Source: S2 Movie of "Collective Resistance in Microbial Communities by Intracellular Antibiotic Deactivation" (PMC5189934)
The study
The authors grow Streptococcus pneumoniae that are genetically susceptible to the antibiotic chloramphenicol, alone or mixed with bacteria carrying the resistance enzyme chloramphenicol acetyltransferase (CAT), and test whether the company of CAT-carrying bacteria changes how the susceptible cells fare.

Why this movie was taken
It is the monoculture comparison for a co-culture movie with CAT-expressing Staphylococcus aureus. Only the susceptible strain D-PEP2K1 (CmS; D39 derivative with firefly luciferase and a kanamycin resistance marker) is present. Cells were spotted on a semi-solid 10% polyacrylamide slide made with growth medium containing 3 µg/ml chloramphenicol (minimal inhibitory concentration given as 2.2 µg/ml) and kept at 37°C. Single panel; the frames look like phase contrast, with cells dark on grey, and no fluorescent marker is described for this strain. The printed clock, read as hours:minutes, runs from 01:00 to 17:00; in the companion movie 01:00 means one hour after the start of cultivation. Methods give one image every 10 min; the interval in this file is not confirmed. Scale bar 5 µm.

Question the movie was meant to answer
What do susceptible pneumococci do over many hours on chloramphenicol-containing medium when no other bacteria are present, in terms of growth, division and appearance?

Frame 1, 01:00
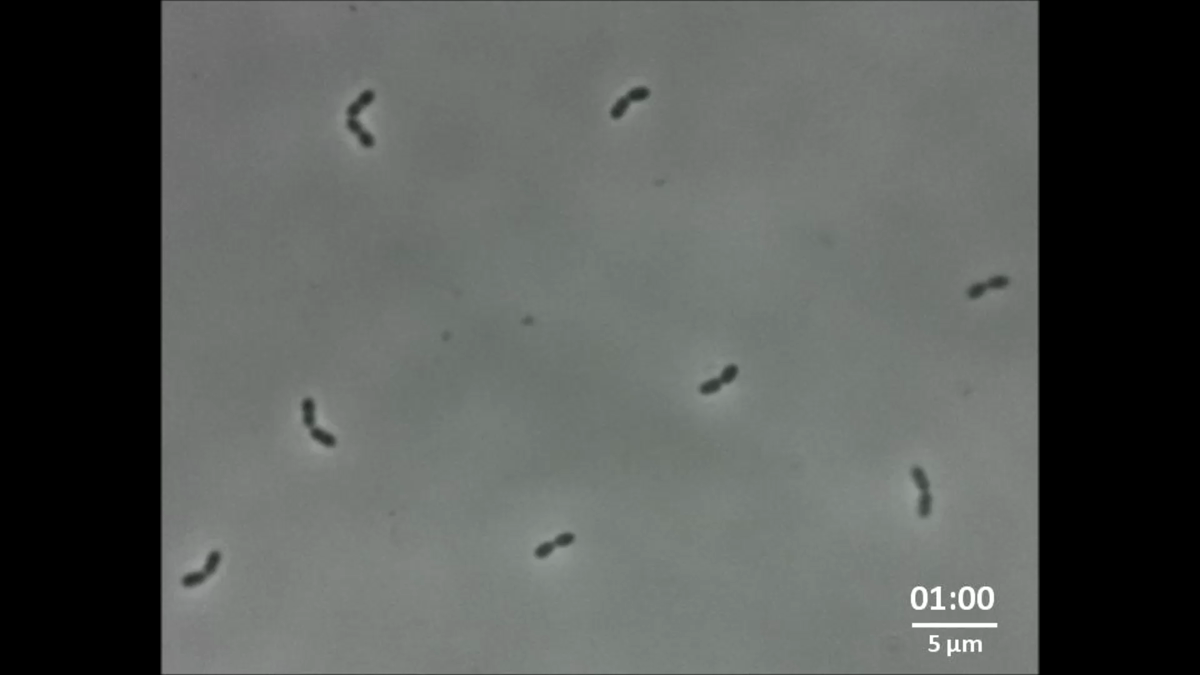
Streptococcus pneumoniae is an ovoid, non-motile coccus that divides at midcell in successive parallel planes. New wall is laid down there, and sisters stay joined until hydrolases cut the shared septal wall, so the species lives as pairs and short chains. In untreated rich medium at 37°C it typically doubles in well under an hour, and each cell here would soon become a microcolony. Chloramphenicol enters the cell and binds the 50S ribosomal subunit, blocking peptide bond formation. These cells lack CAT and have no CAT-carrying neighbours, so nothing acetylates the drug, and at 3 µg/ml, just above the MIC, it should stay potent. The movie asks whether such cells stall, creep forward or die, since arrest and death are different outcomes of blocked translation.

At one hour, eight well-separated groups are present, mostly pairs about 2.5–3 µm long, with constrictions at the junctions; one is a bent chain of two pairs, and some cells in other groups also look indented at midcell. These cells were therefore caught at various stages of division. All are uniformly phase-dark with intact outlines, so they still hold dense cytoplasm and have not lysed. One frame cannot tell whether they are still growing or already arrested, nor whether they are viable.

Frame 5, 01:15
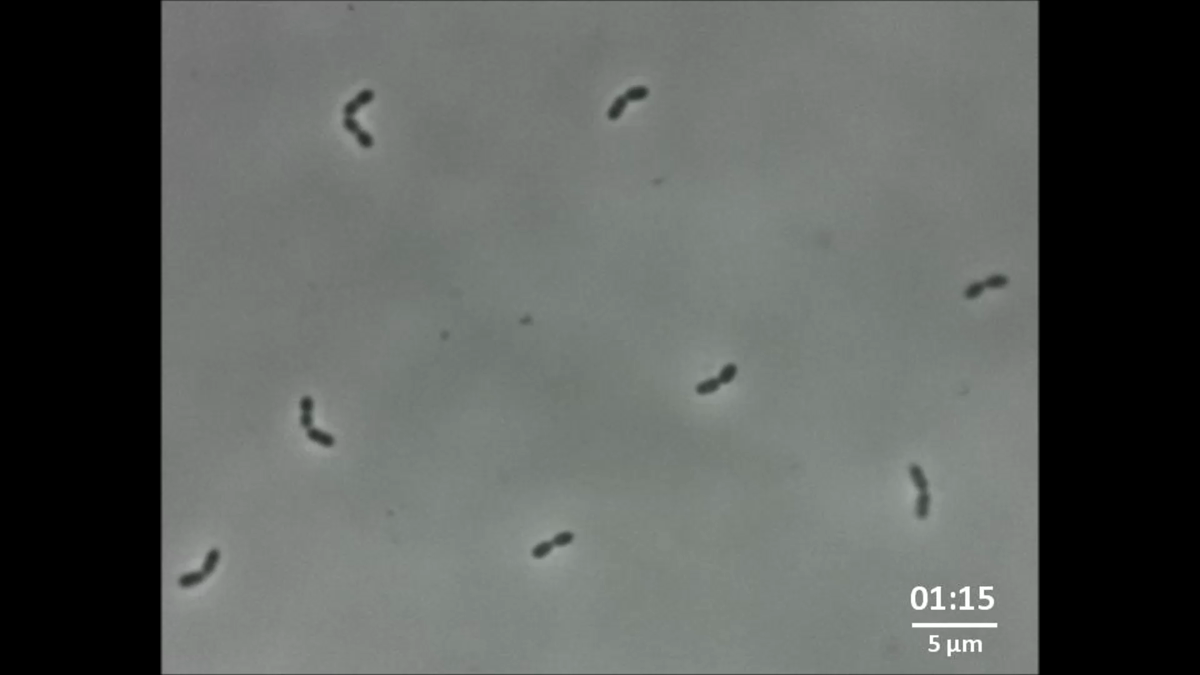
The pneumococci are growing very slowly at most, as expected if chloramphenicol is holding most of their ribosomes. All eight groups persist without a clear new separation. Several pairs, including the one nearest the scale bar, look longer by perhaps a few percent, a gain close to what these images can resolve. Untreated cells doubling every 30–40 minutes would add roughly 30–40% in this time, so growth is already strongly restrained.

In the bent three-lobed group, the cell already indented at midcell now looks more clearly split into two lobes. If real, this is probably septation continuing with division and wall-building enzymes made earlier, plus whatever translation escapes a dose barely above the MIC. Peptidoglycan synthesis does not need the ribosome directly, so it can outlast the block for a while. A slight focus change could also sharpen that notch.

The cells remain phase-dark with intact outlines, so none has visibly lysed, though viability remains unknown.

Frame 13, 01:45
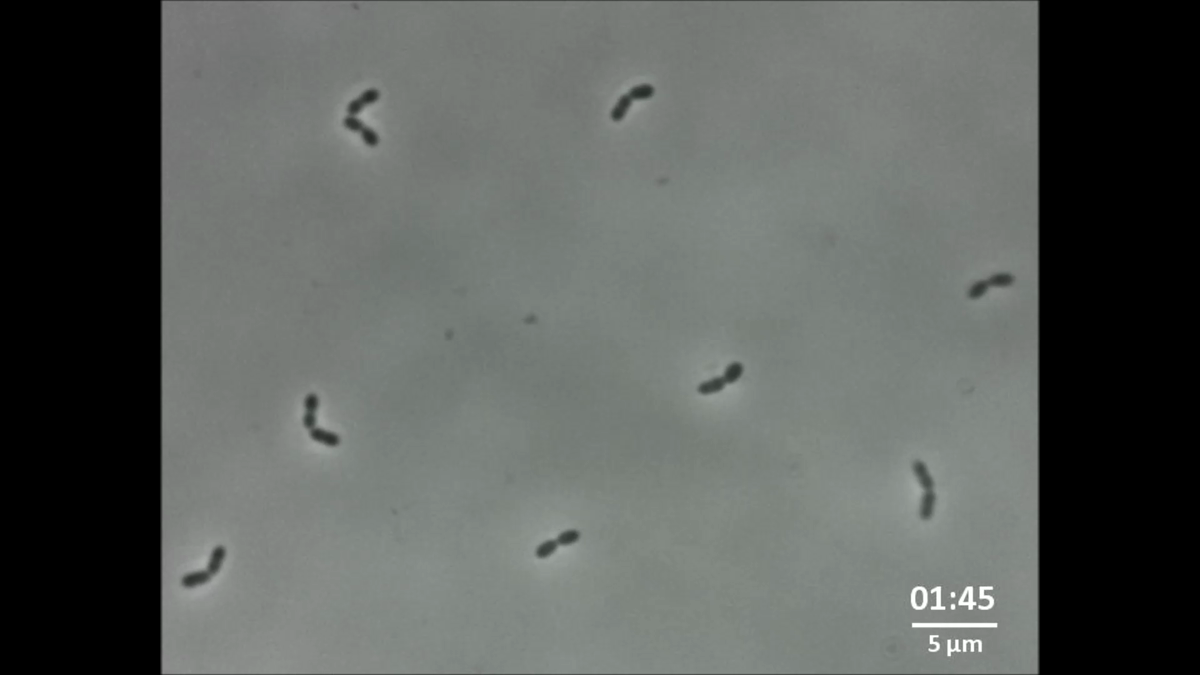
The pneumococci are still growing slowly, so chloramphenicol has throttled protein synthesis without stopping it completely. Several pairs, including the central one and the one nearest the scale bar, lengthen by roughly 5–10% in 30 minutes. Along with the small gain seen earlier, this favours real elongation over measurement noise and would imply a doubling time of several hours. Wall synthesis by existing enzymes probably contributes, along with residual translation.

The bent four-cell chain changes abruptly in the last 15 minutes: its two pairs fold closer together and a clearer gap opens at their junction. Hydrolases have probably cut much of the shared septal wall, leaving a hinge on which the pairs swing. In other work, LytB and PcsB act in pneumococcal separation, though this movie does not identify the enzyme. A shift on the gel could also have moved the pairs, but the neighbouring groups did not fold similarly. Separation completes an earlier division and need not require a new one. No cell has lysed.

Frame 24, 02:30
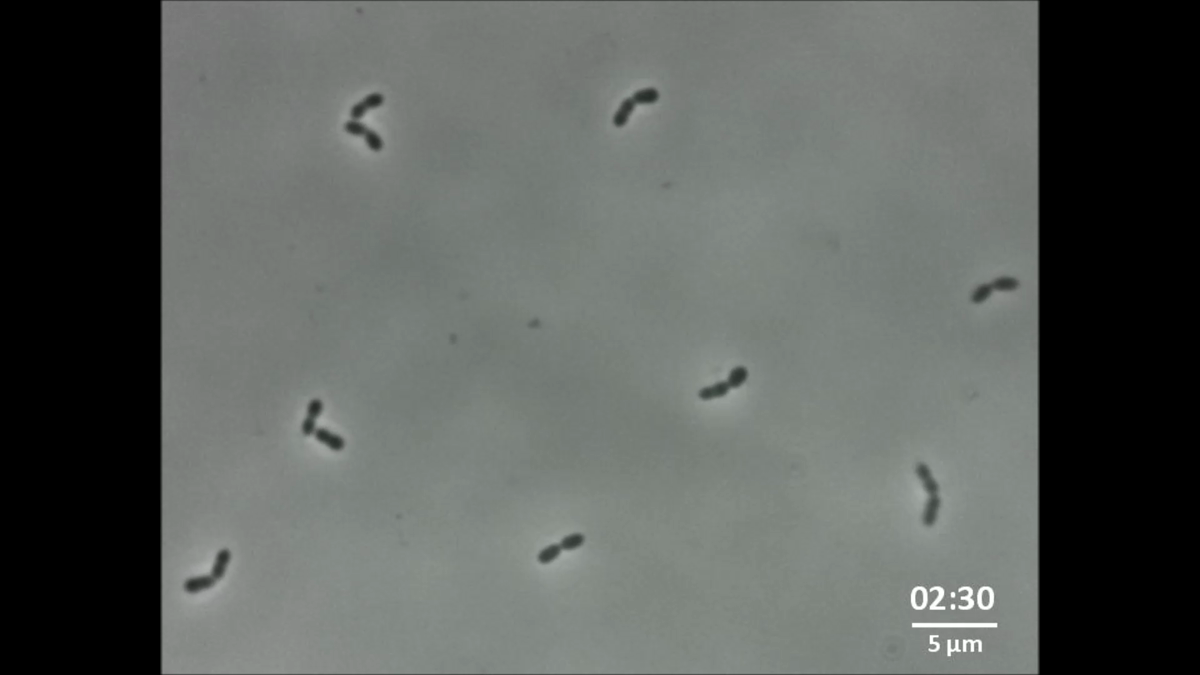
The pneumococci are still moving through division while their growth slows. In the central pair, the longer cell deepens its midcell notch until two lobes are clear, and the upper cell of the pair nearest the scale bar also becomes more indented. FtsZ and the septal wall synthases already in these cells probably keep drawing the wall inward, with residual translation supplying some replacement protein. The measurable pairs lengthen by about 5–7% in 45 minutes, against 5–9% in the previous 30, so growth is slower but has not stopped. Some cells also broaden, such as the rounder cell of the central pair, from about 0.74 µm at the start to 0.85 µm. Healthy pneumococci hold their width nearly constant, so new wall is probably being placed less tightly than normal.

The bent three-lobed group now hinges as the four-cell chain did: its two-lobed arm is clearly tilting by 02:00, and by 02:15 a gap has opened beside the other arm. A second group doing this at a different time favours local cutting of shared septal wall over gel movement, which would tend to shift neighbours together. The four-cell chain stays folded. All groups remain phase-dark and unlysed.

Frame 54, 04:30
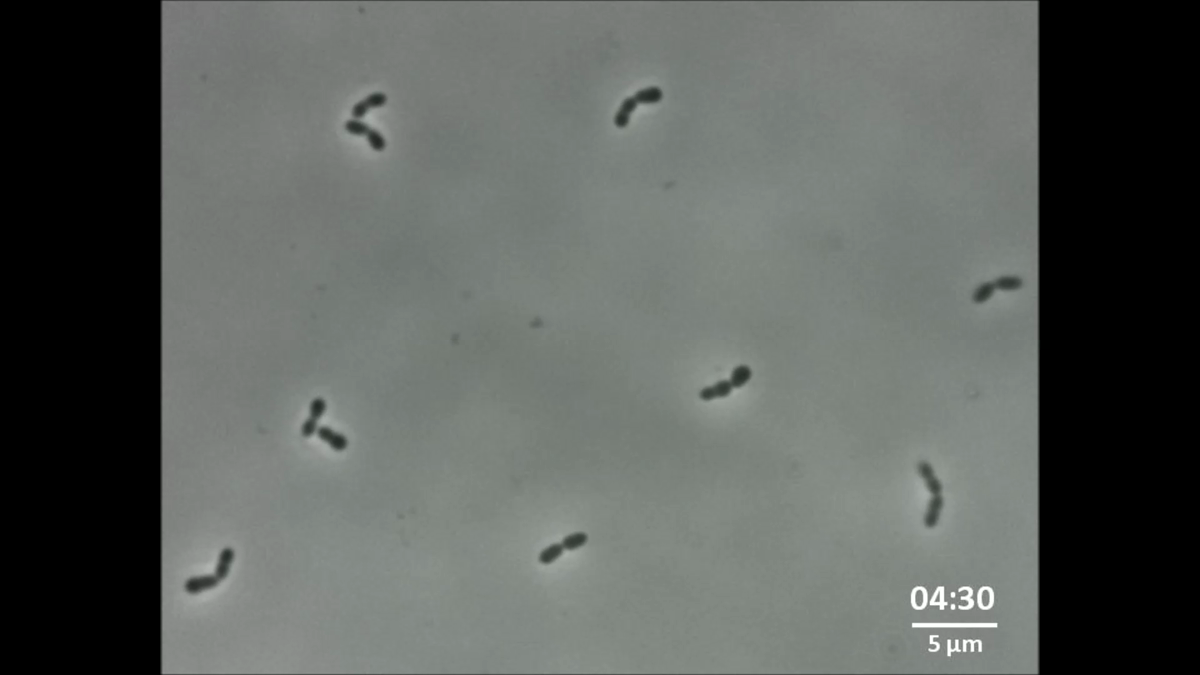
The pneumococci grow a little more and come to a near stop by the end of these two hours, in which untreated cells could have doubled three or four times. Group count stays at eight. Every measurable pair is about 3–6% longer than at 02:30 and roughly 7–12% larger in area, but most of that gain comes early and almost none in the last half hour. Since 01:00 the pairs have become about 20–30% longer and 30–45% larger in area, well short of one doubling. The several-hour doubling time I inferred earlier therefore did not hold; this curve looks like a gradual run-down of existing wall and division machinery, probably as short-lived proteins decay and chloramphenicol blocks most replacement.

Some cells still broaden, and the rounder cell of the central pair now reaches about 0.9 µm. The central notch sharpens slightly, but no new separation follows, and the two hinged groups settle by only a few degrees.

Every cell remains phase-dark with an intact outline, so the envelope still holds dense cytoplasm and LytA, the autolysin that can dissolve pneumococci, has not visibly lysed them. This fits bacteriostasis, but chloramphenicol is described as bactericidal for pneumococci (PMC4929435), and a cell may lose viability without lysing.

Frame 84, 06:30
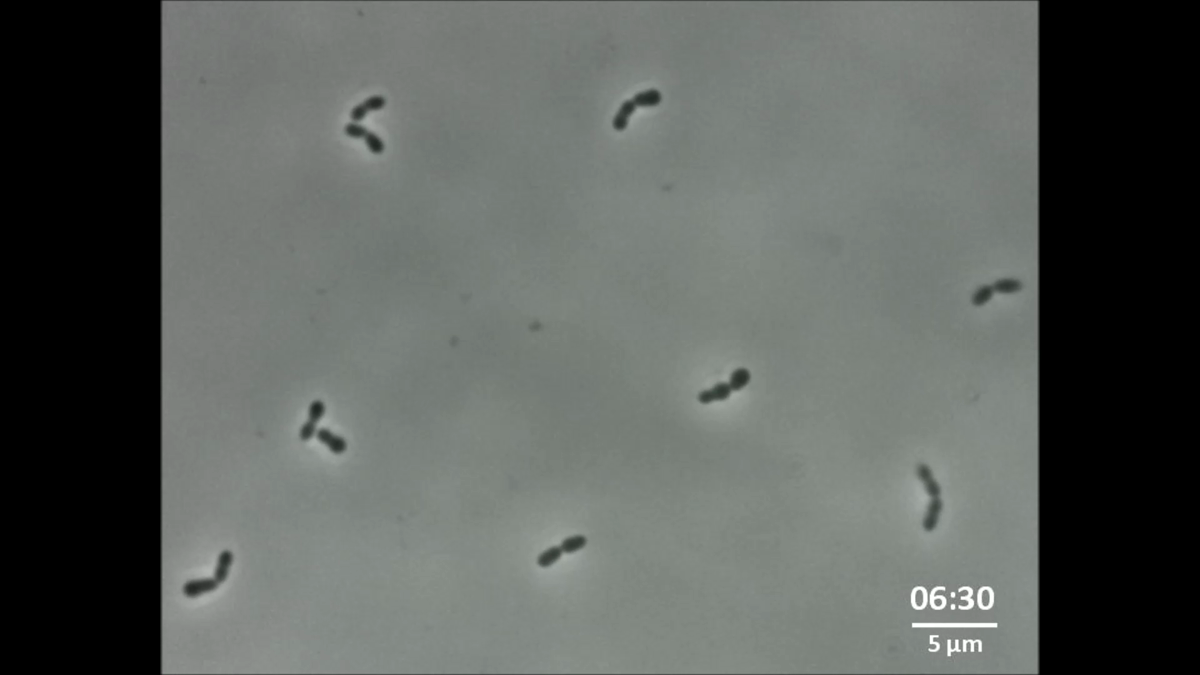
The pneumococci stop growing: over two hours the total cell area rises by only about 2%, mostly from the last traces of thickening in a few cells, and no cell divides or lyses. All eight groups keep their lengths to within about 3%, along with their hinge angles, and the constriction in the central cell has neither closed nor relaxed. This supports the idea that the early elongation and septation were a run-down of existing machinery, and suggests that any residual translation is too weak to restart either process. With no CAT present to acetylate it, chloramphenicol probably remains effective around these cells. Crowding or nutrient exhaustion is an unlikely cause with so few cells, though a drug-free control would be needed to rule out a limit of the slide itself.

The cells remain phase-dark, so their envelopes still retain dense cytoplasm. In other work, blocking protein synthesis can itself make pneumococci less prone to autolysis, so this lack of lysis cannot tell living, arrested cells from dead, intact ones.

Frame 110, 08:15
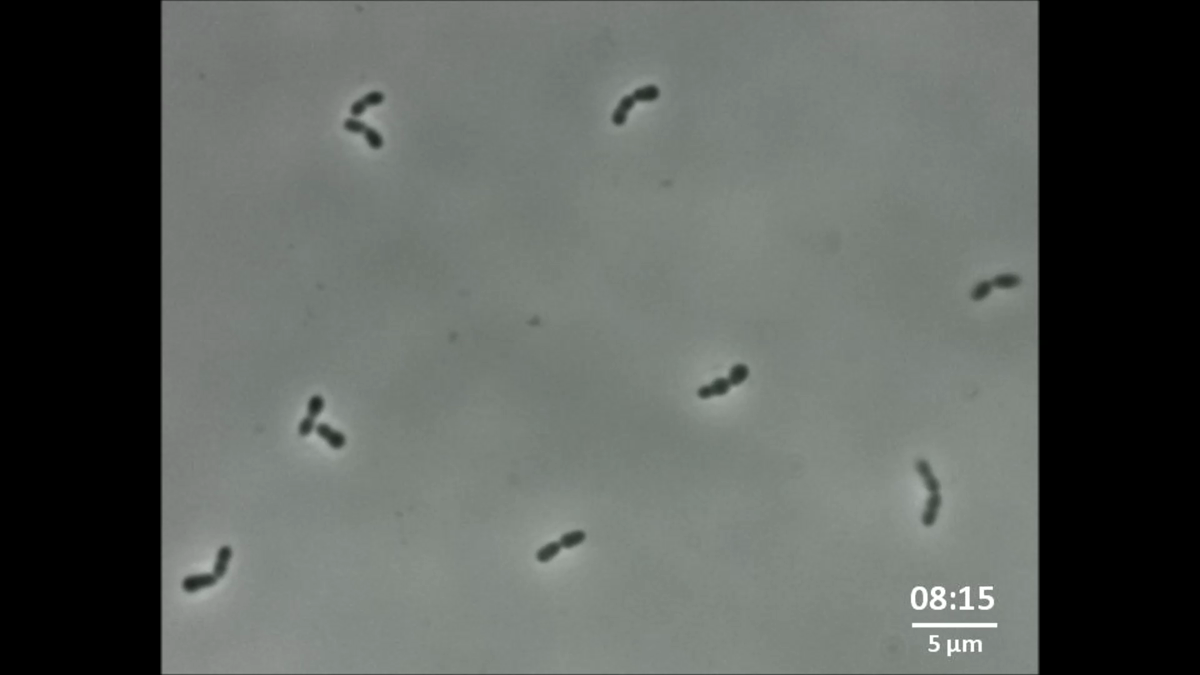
The pneumococci remain arrested, but individual cells start to lose volume. In the pair nearest the four-cell chain, the outer cell shrinks by about 7% between 07:30 and 07:45 while its sister does not change. One cell of the edge pair on the scale bar's side also shrinks, by roughly 10% around 06:30. Neither recovers. A sudden, lasting contraction in one cell, with its sister unaffected, is hard to explain by focus. It probably means lost turgor: the membrane leaks or can no longer hold its ion gradients, water follows, and the stretched wall relaxes. In E. coli attacked by a membrane-active peptide, shrinkage coincides with membrane permeabilization (PMC5509375). Both cells stay phase-dark, so their large molecules are mostly retained.

No cell grows, divides or lyses. Arrest has now lasted nearly four hours, with no sign of adapting to the drug or outlasting it, and the central cell's constriction is still frozen partway. The pair nearest the scale bar is somewhat paler than the central pair but shows no marked further fading here. Intact outlines still leave viability open, which would need regrowth on drug-free medium or a viability stain to test.

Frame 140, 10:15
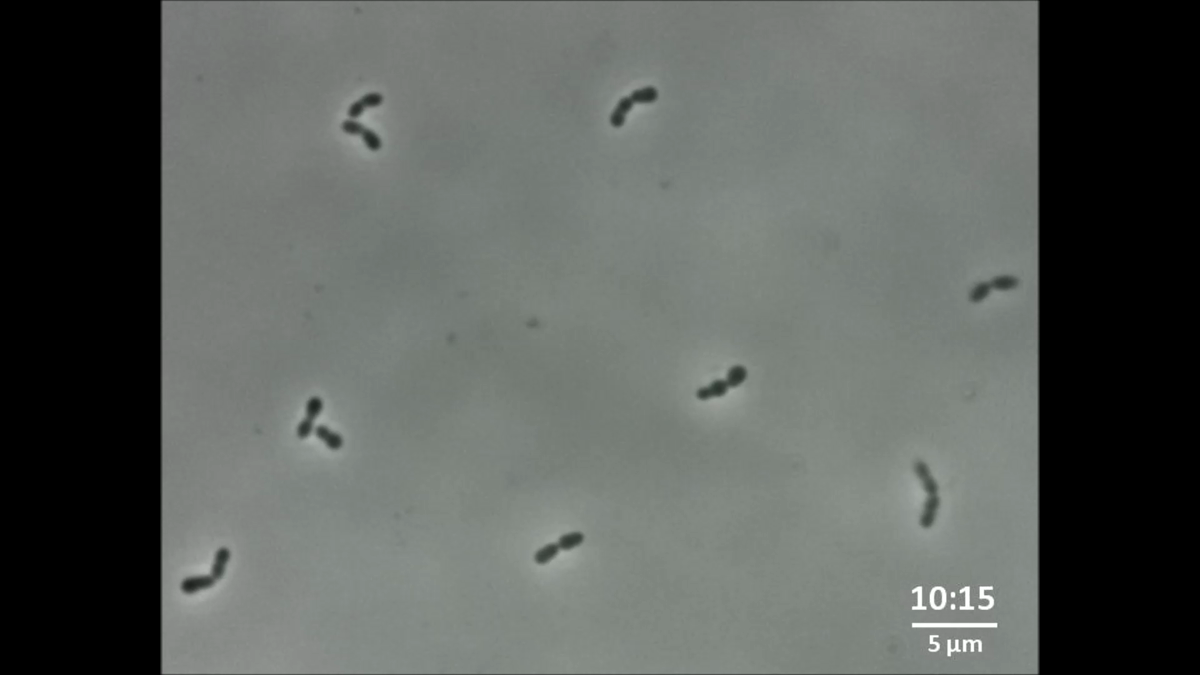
The pneumococci stay arrested, and further cells contract one at a time. The clearest is the free arm of the three-lobed group, which loses about 15% of its area and about 10% of its length between 08:45 and 09:00, while the other arm beside it keeps its size. The notched cell of the central pair then shrinks by about 7% at 10:00. None regains its size. Loss of turgor through a failing membrane is again the likely reading, and each such step may mark the moment a cell stops maintaining itself, although no dye reports this here.

Chloramphenicol reaches all the cells, yet they fail hours apart and sisters fail separately. Timing therefore probably depends on each cell's own reserves or damage, not on a shared signal or a change in the slide. No cell escapes to found a microcolony, but with fewer than two dozen cells in view, a rare resistant mutant would almost certainly be missed. The contracted cells stay phase-dark and unlysed, so LytA has not visibly destroyed their walls. Arrest is now close to six hours old, and an unchanged dark outline alone cannot show that a cell could resume growth.

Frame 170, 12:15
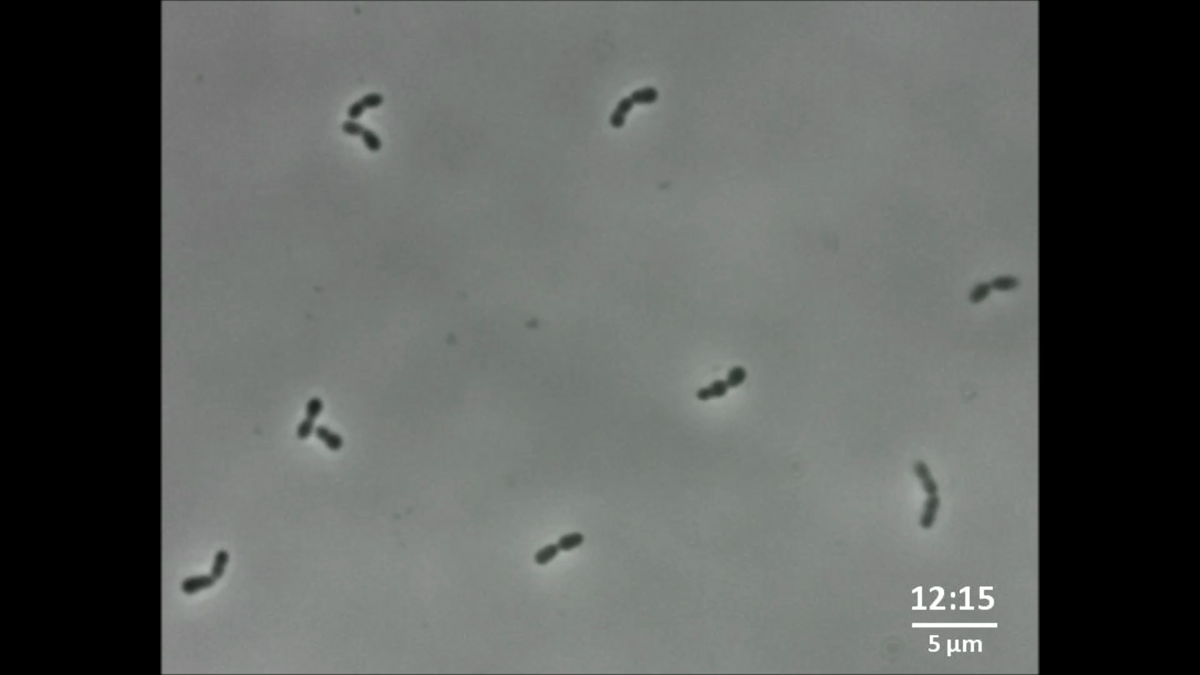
No pneumococcus grows, divides or lyses in these two hours, but cells keep contracting singly. The rounder cell of the central pair shrinks by about 9% between 10:15 and 10:30, soon after its notched sister did. In the bent pair at the field's edge, on the far side from the scale bar, the smaller cell loses about 12% of its area between 12:00 and 12:15 while its sister hardly changes. Both stay dark. These cells have probably lost turgor, so the quiet field hides a slow, unsynchronised failure.

Growth has now been arrested for nearly eight hours. Chloramphenicol is generally stable over such times, and with no CAT present its concentration has probably barely fallen, so a late escape through drug decay is not expected and none is seen.

The cross-linked wall can preserve a cell's outline even when metabolism has run down. Pneumococci in stationary phase die partly through the hydrogen peroxide they make themselves (PMC12029793), and arrested cells that cannot replace damaged proteins might fail in a similar way. The longer this lasts, the less it can be assumed that these cells would resume growth if the drug were removed.

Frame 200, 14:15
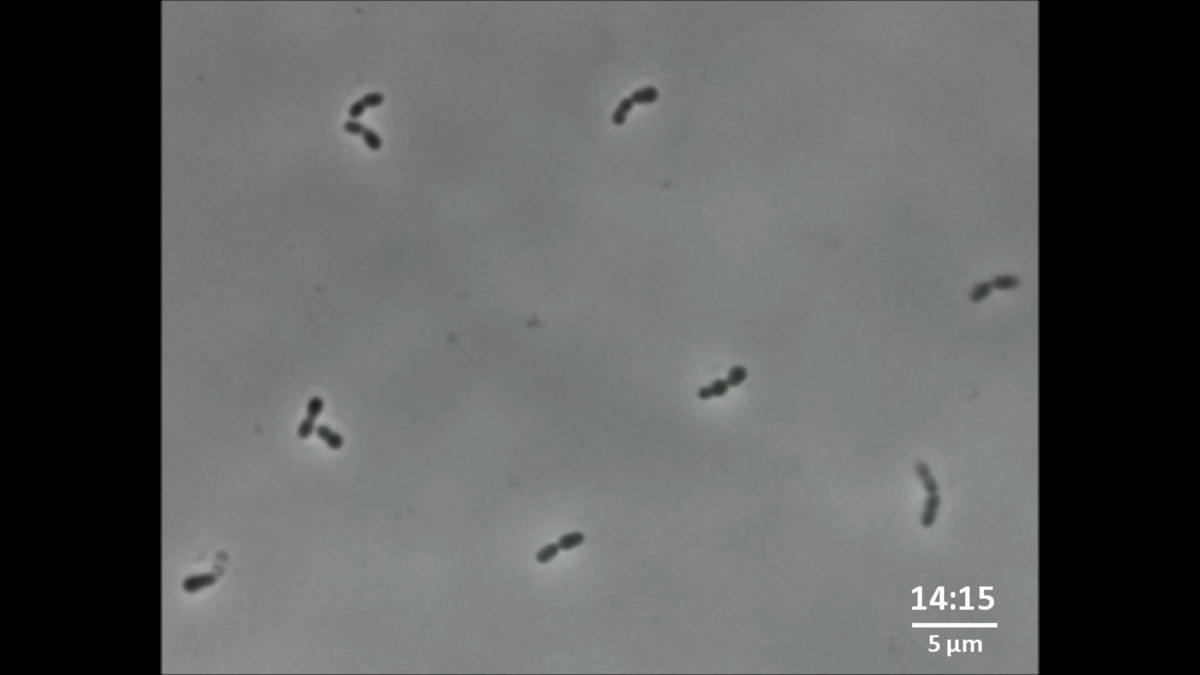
One pneumococcus has now lysed, the first on the slide. In the bent pair at the field's edge, on the far side from the scale bar, the smaller cell, which had already contracted at 12:15, is still dark at 12:45, distinctly paler by 13:15, and a nearly transparent ghost by 14:00–14:15. Contraction nearly an hour before fading suggests that turgor failed first and the wall gave way later, letting the dense cytoplasm escape. LytA digesting the wall is a likely cause; in other work it is held off the wall during growth and released in stationary phase (PMC6456293). Two separate lobes persist in the ghost, so this cell had been partway through its own division.

Its attached sister stays dark, so the septum between them was probably already sealed. Other cells contract without lysing: the upper cell of the pair nearest the scale bar loses about 15% of its area between 12:15 and 12:45 and stays paler, and the inner cell of the pair nearest the four-cell chain loses about 15% between 14:00 and 14:15. A cell in a further pair shrinks by about 10% more slowly.

Prolonged arrest is thus not harmless, though drug, starvation and oxidative damage cannot be separated here.

